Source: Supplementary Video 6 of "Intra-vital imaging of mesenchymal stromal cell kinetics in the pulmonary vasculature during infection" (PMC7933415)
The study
The authors give fluorescently labelled mesenchymal stromal cells (MSCs) intravenously to anaesthetised, ventilated C57BL/6 mice, healthy or with E. coli pneumonia, and follow the cells in the lung through a window in the chest wall.

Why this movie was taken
The text does not cite this video and its caption gives only its number. From the file order and the magnified view it is probably part of the high-magnification (40x objective) intravital observation of individual MSCs after infusion, but this is unsure. Single greyscale panel; bright signal is most likely CFSE, a dye loaded into the MSCs before infusion. Vessels are not separately labelled as far as can be told. Whether the mouse is healthy or infected, the time after infusion, the playback speed and the scale are not given. Intravital recordings in the study were made at 25 frames per second. The lung is ventilated, so the whole field may shift.

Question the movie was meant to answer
How do individual labelled MSCs look and behave in the lung over the period filmed?

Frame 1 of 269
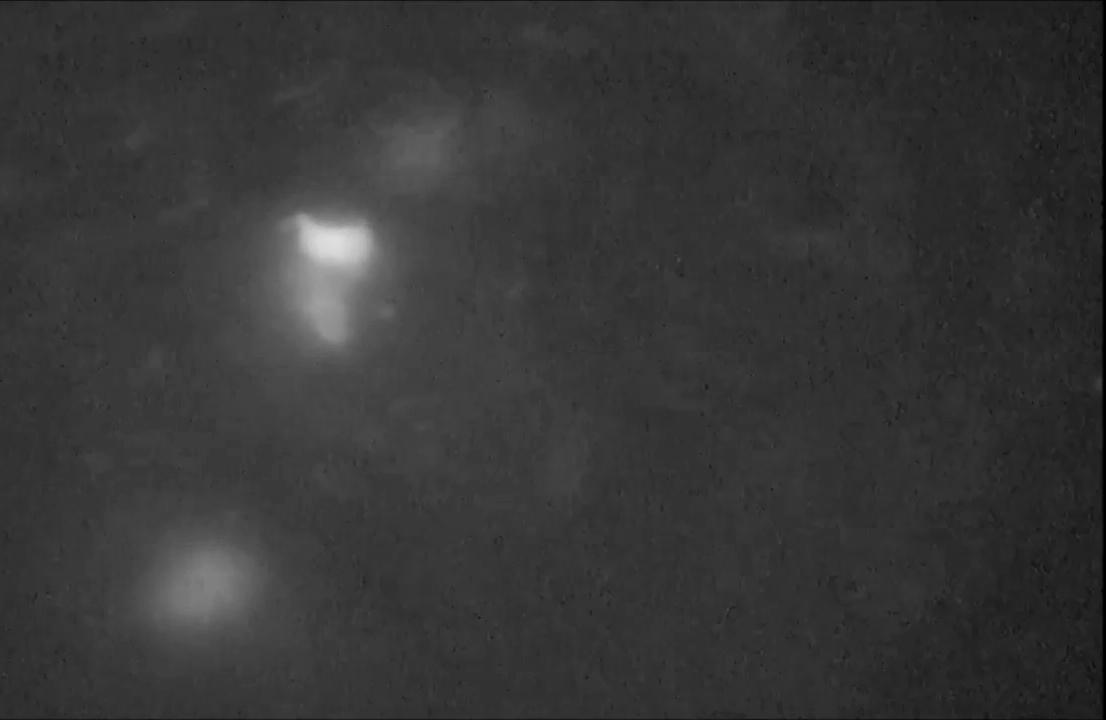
Intravenously infused mesenchymal stromal cells (MSCs) pass through the right heart and meet the lung's capillary bed first. Cultured MSCs are often 15–30 µm across, whereas alveolar capillaries are mostly under 10 µm, so many cells wedge in narrow vessels. In other work, adhesion molecules such as VCAM-1 on endothelium and VLA-4 on MSCs also help hold them. A held cell may stay, deform and squeeze onward, or shed fragments, and the movie can test which of these individual cells do. The likely label, CFSE, binds proteins inside the cell, so its signal outlines the cell body but does not report viability or function.

One MSC appears already lodged and pressed out of the rounded shape it would have in suspension: its intense, blocky body has a flat edge and a pointed corner, and a dimmer part tapers away from it. This is probably a cell moulded by a vessel or branch point, although two overlapping cells, or a cell with a fragment, would look similar. A second, rounder cell and a fainter patch are blurred, probably because they lie deeper and air-filled alveoli scatter their light. The vessels are unlabelled, so confinement is inferred, and one frame cannot show whether any cell is arrested.

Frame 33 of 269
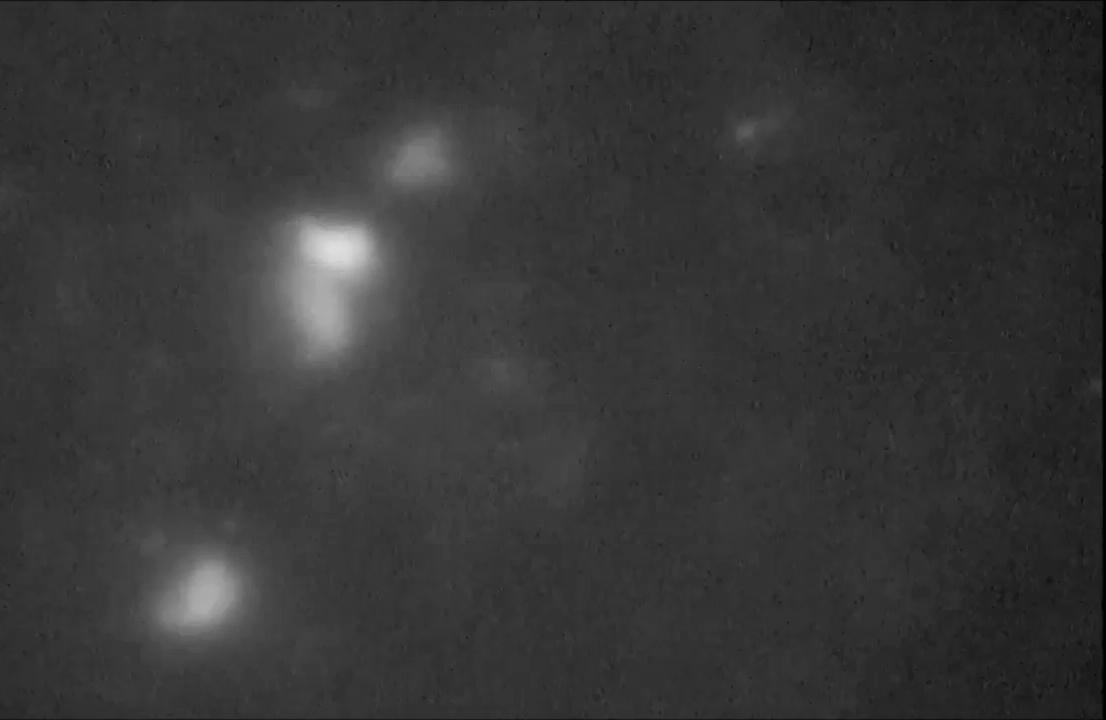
The MSCs behave as arrested cells while blood probably keeps flowing past them. Twice, near frames 5 and 19, the tissue swings by nearly one cell width and recoils, and the blocky MSC, the lower cell and the fainter one go out and return together, as expected if ventilation moves the lung. The same motion changes focus: when the lower cell sharpens, the blocky MSC softens, which supports their lying at different depths. The lower cell's earlier roundness was largely blur; in better focus it is oblong and uneven, so it too may be moulded by a vessel. The blocky MSC shows no lasting change in shape.

In contrast, a small fluorescent body appears during the second swing, first as a blurred haze and ring beside the fainter cell at frames 19 to 21, where the previous swing showed none. It pauses until frame 23, then travels away in uneven steps, bending its course, about three to four MSC widths by frame 33. That is too fast for crawling if playback is near real time, so flow probably carries it through an open vessel. It may be an MSC fragment, labelled debris or a small cell. No fragment is seen leaving the arrested cells, though its start so close to the fainter cell means that shedding or dislodgement there cannot be excluded.

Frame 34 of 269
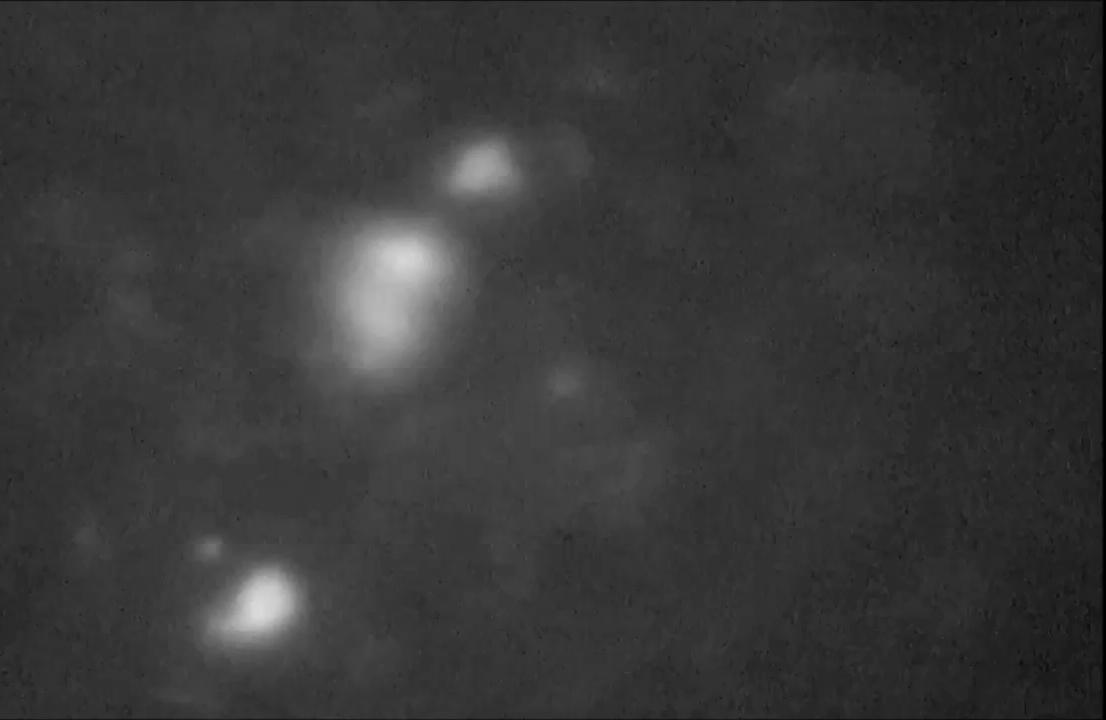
The lung tissue itself moves here, carrying its arrested MSCs with it, for the third time and 15 frames after the previous swing. Between consecutive frames the blocky MSC, the lower cell and the fainter cell all shift the same way by nearly one cell width while keeping their spacing. Separate cells crawling or flowing would not move in such step, so a ventilator breath, or possibly a heartbeat, is the likely cause.

The tissue also moves in depth: the lower and fainter cells sharpen as the blocky MSC blurs, so its rounder outline is probably defocus, not relaxation. The fainter cell now looks compact and wedge-shaped, so its earlier dimness was at least partly defocus.

A small fluorescent body beside the lower cell, barely visible before, brightens and shifts with it, in the same place relative to the MSCs as at the two earlier stretches. It is probably a held fragment or debris coming into focus, with no sign of fresh shedding. The travelling body spreads into a faint, broad disc near where it last was, so it has gone out of focus rather than flowed out of view.

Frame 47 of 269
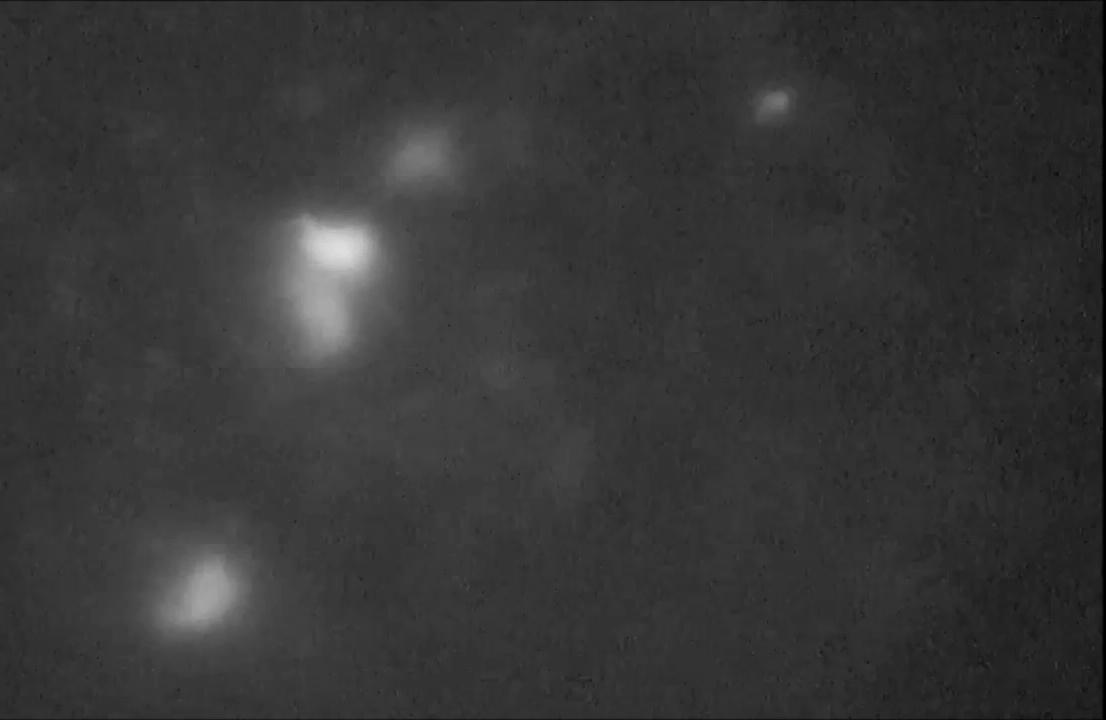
The small travelling body comes to rest while the MSCs remain lodged and the lung tissue swings back through what is probably one ventilator cycle. The body can be followed in every frame: it is a blurred disc at frame 35, condenses by frame 41, and from about frame 35 stays within a small fraction of an MSC width of one place relative to the blocky MSC. It has probably wedged or stuck to endothelium after a last step during the stretch; its identity is not proven.

The three MSCs return together, mostly by frame 36 and fully by about frame 41, then hold nearly still to frame 45. The blocky MSC regains its flat edge and pointed corner, so the rounding was defocus and its moulded shape persists. Its tapering part brightens relative to the flat end whenever focus shifts toward the lower cell. That part probably lies deeper, either as one cell extending down a vessel or as a second cell behind it. By frame 47 the lower and fainter cells sharpen again, suggesting another breath is starting. No MSC visibly crawls, detaches or sheds a fragment.

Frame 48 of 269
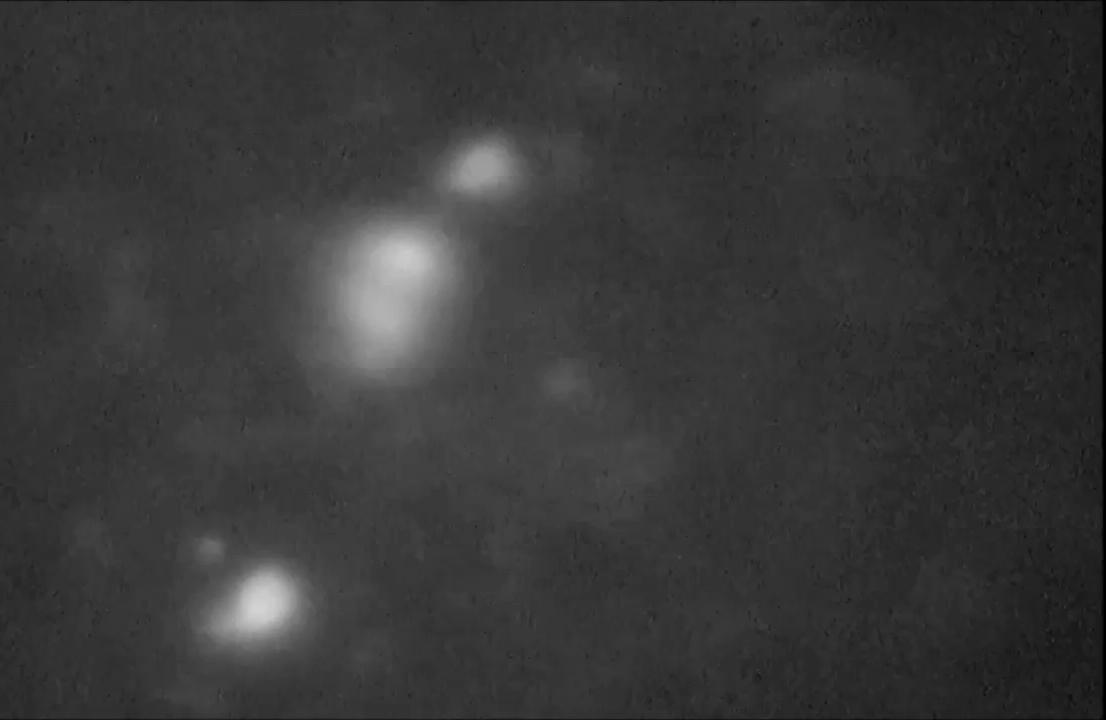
The lung tissue makes another quick excursion, the fourth so far, carrying its lodged MSCs through what is probably the next ventilator breath. All three shift the same way by nearly one cell width and keep their spacing, as they did going into frame 34. The repeat comes 14 frames later. Because about one frame in six merely repeats its predecessor, this spans 12 distinct images, about 0.48 s or 125 cycles per minute if 25 images were recorded each second. That suits mouse ventilation and is much slower than a typical mouse heartbeat, so it weakens the heartbeat alternative.

The MSCs hold through this repeated stretch. The lower and fainter cells sharpen while the blocky MSC blurs into two similarly bright lobes, again consistent with its tapering part, or a second cell, lying deeper.

The small body beside the lower cell reappears in the same relative place, so it is held, not freshly shed. The compact body beyond the fainter cell becomes a faint, broad patch displaced with the tissue, which favours defocus over its being swept away.

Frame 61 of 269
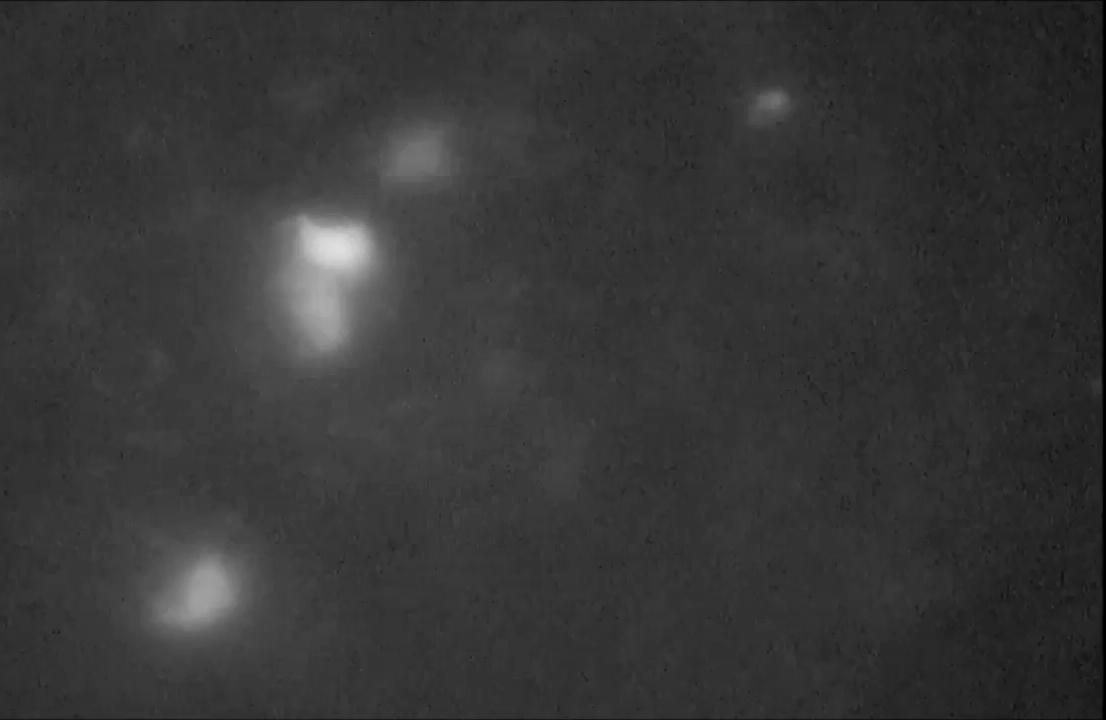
The MSCs stay lodged as the lung swings back from this breath, mostly within about two frames, pauses to frame 53, completes its return at frame 54, and then rests nearly still until about frame 59. The blocky MSC regains its flat edge, pointed corner and taper, so its moulded shape has survived repeated breath-like cycles. By frame 61 the lower and fainter cells sharpen again, as expected if the 14-frame rhythm continues.

The compact body beyond the fainter cell returns too, at its earlier distance from the blocky MSC. It sharpens during the rest phase, so it is probably held in tissue near the depth in focus at rest. A tiny spot beside the taper is visible mainly during the rest phase and keeps its place, so fresh shedding is unlikely.

By frames 49 to 50 a faint spot lies on another side of the lower cell, then fades. It stood in the same place during the two previous recoils, whereas the first small body shows at full stretch. They are therefore probably two separate held bodies at different depths, not one body moving.

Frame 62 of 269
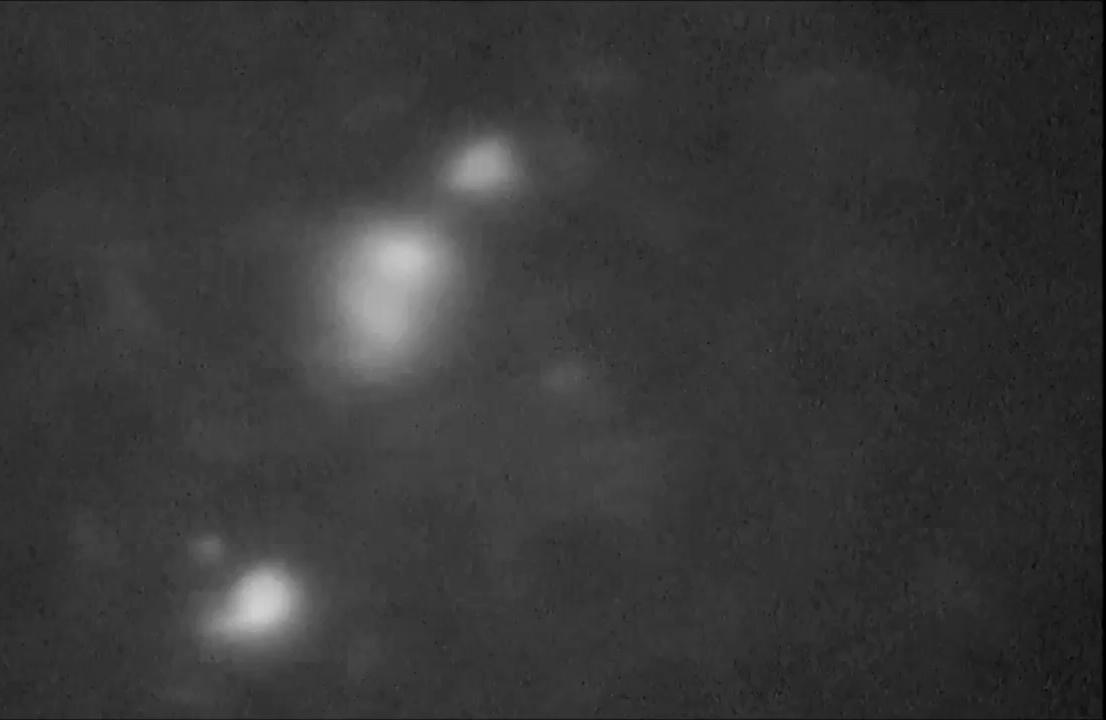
The ventilated lung makes its fifth breath-like excursion exactly when the 14-frame rhythm predicted, after those near frames 5, 19, 34 and 48. Such regularity fits a mechanical ventilator better than spontaneous breathing, though the timing still assumes real-time playback. In one frame the three lodged MSCs shift together by most of a cell width and largely keep their spacing, so tissue motion carries them and their hold survives another stretch. The lower and fainter cells sharpen while the blocky MSC blurs into two lobes, the same reversible change of depth as before.

The small body beside the lower cell reappears on the same side and at the same distance as at every earlier full stretch. This strengthens the view that it is held there, and that the spot seen during recoil is a separate body at another depth. A dim spot away from the three cells also moves with the tissue and sharpens, so it is probably a deeper fragment, debris or out-of-focus cell. The compact body beyond the fainter cell is again lost, probably to defocus.

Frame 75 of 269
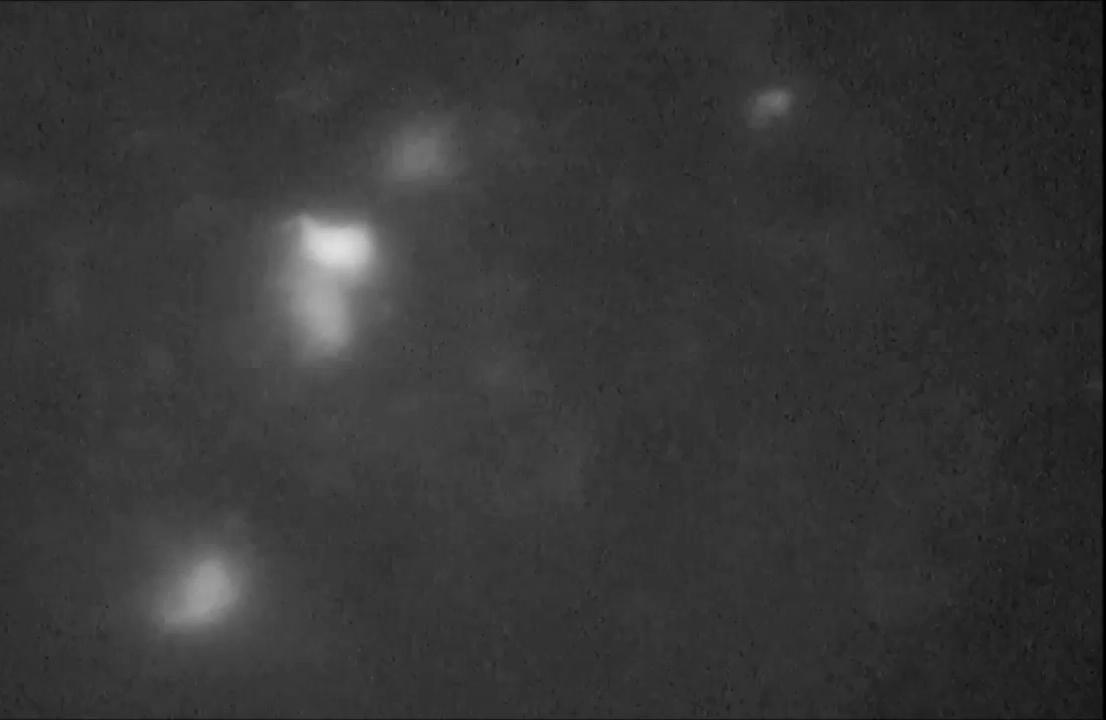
The ventilated lung recoils from its fifth breath-like excursion, and the MSCs stay lodged. About half the return is over by frame 64 and three-quarters by frame 65; the tissue then pauses, completes its return in a second step at frame 68, and rests to frame 73. The earlier breaths recoiled in the same two stages. Passive elastic deflation with a brief hold is possible, but airway pressure is not shown. The blocky MSC again recovers its flat edge, corner and taper, so its moulded shape endures.

The compact body beyond the fainter cell condenses from a broad haze at frame 64 to a sharp, uneven body by frame 69, in its earlier place. This directly supports a held body passing through focus. It is sharpest when the lower cell is most blurred, so the two lie at opposite ends of the depth range; if blur of the lower cell means depth, the compact body lies nearer the lung surface.

The spot on another side of the lower cell returns from frames 63 to 66, the recoil phase at which it showed before, which supports a second held body; shedding fits poorly. By frame 75 the lower and fainter cells resharpen, suggesting another breath is starting.

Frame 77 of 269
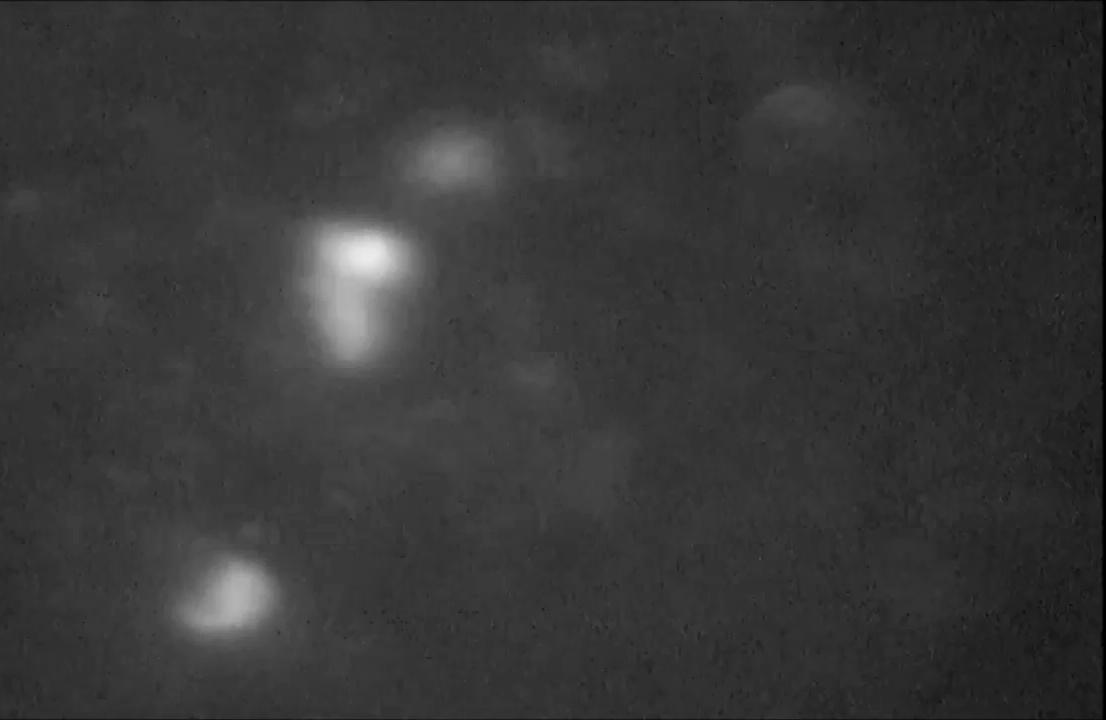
The lung takes what is probably its sixth ventilator inflation, and the MSCs ride with the tissue, still lodged. The 14-frame rhythm predicted an excursion at about frame 76, and by frame 77 all three cells have shifted the same way by roughly half a cell width. Frame 76 only repeats frame 75, so the full stretch may have gone unrecorded and the breath need not be shallower. The blocky MSC's flat edge and corner soften again, as in earlier breaths. The lower cell instead resolves into a curved body with a short extension, which fits moulding along a vessel better than a free, rounded cell would.

The compact body beyond the fainter cell spreads into a faint disc and moves the same way, again blurring in place rather than leaving with flow.

The small body that moves with the lower cell here is the second one, in the place it takes during recoil; the first, seen at full stretch, is not visible. No MSC detaches or sheds a fragment.

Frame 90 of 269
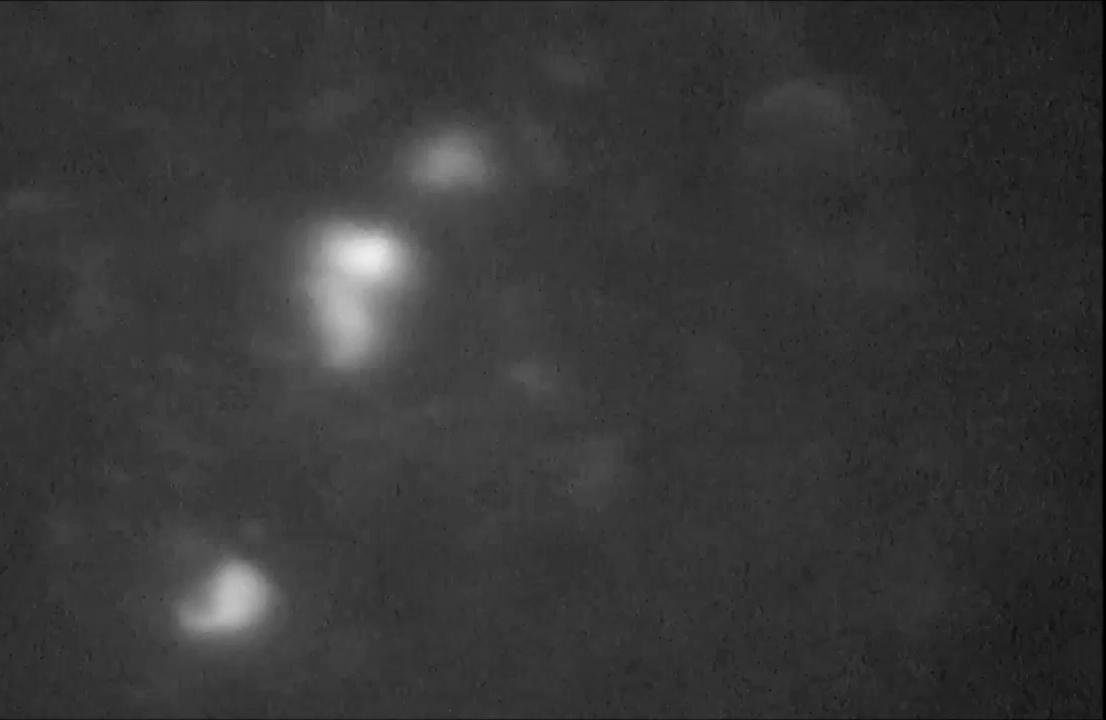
The ventilated lung completes another probable breath, and the MSCs remain lodged. Recoil brings all three cells about halfway back by frame 79 and most of the way by frame 82, and they then nearly rest to frame 88. The next shared shift is present by frame 90, close to the 14-frame rhythm. At this stretch the three cells lie almost where they did at frame 77, so repeated loading has caused no visible slippage, though slower crawling could escape so short a record.

The blocky MSC regains its corner and taper during rest, then blurs into two lobes, while the lower cell again resolves into a curved body with a short extension. That shape recurs with focus, supporting stable moulding rather than active protrusion.

The second small body beside the lower cell can be followed in one place from frame 77 to about 81, fades as focus leaves it, and returns there by frame 90. This favours a held fragment or debris, lying at a different depth from the first small body rather than being the same one changing sides.

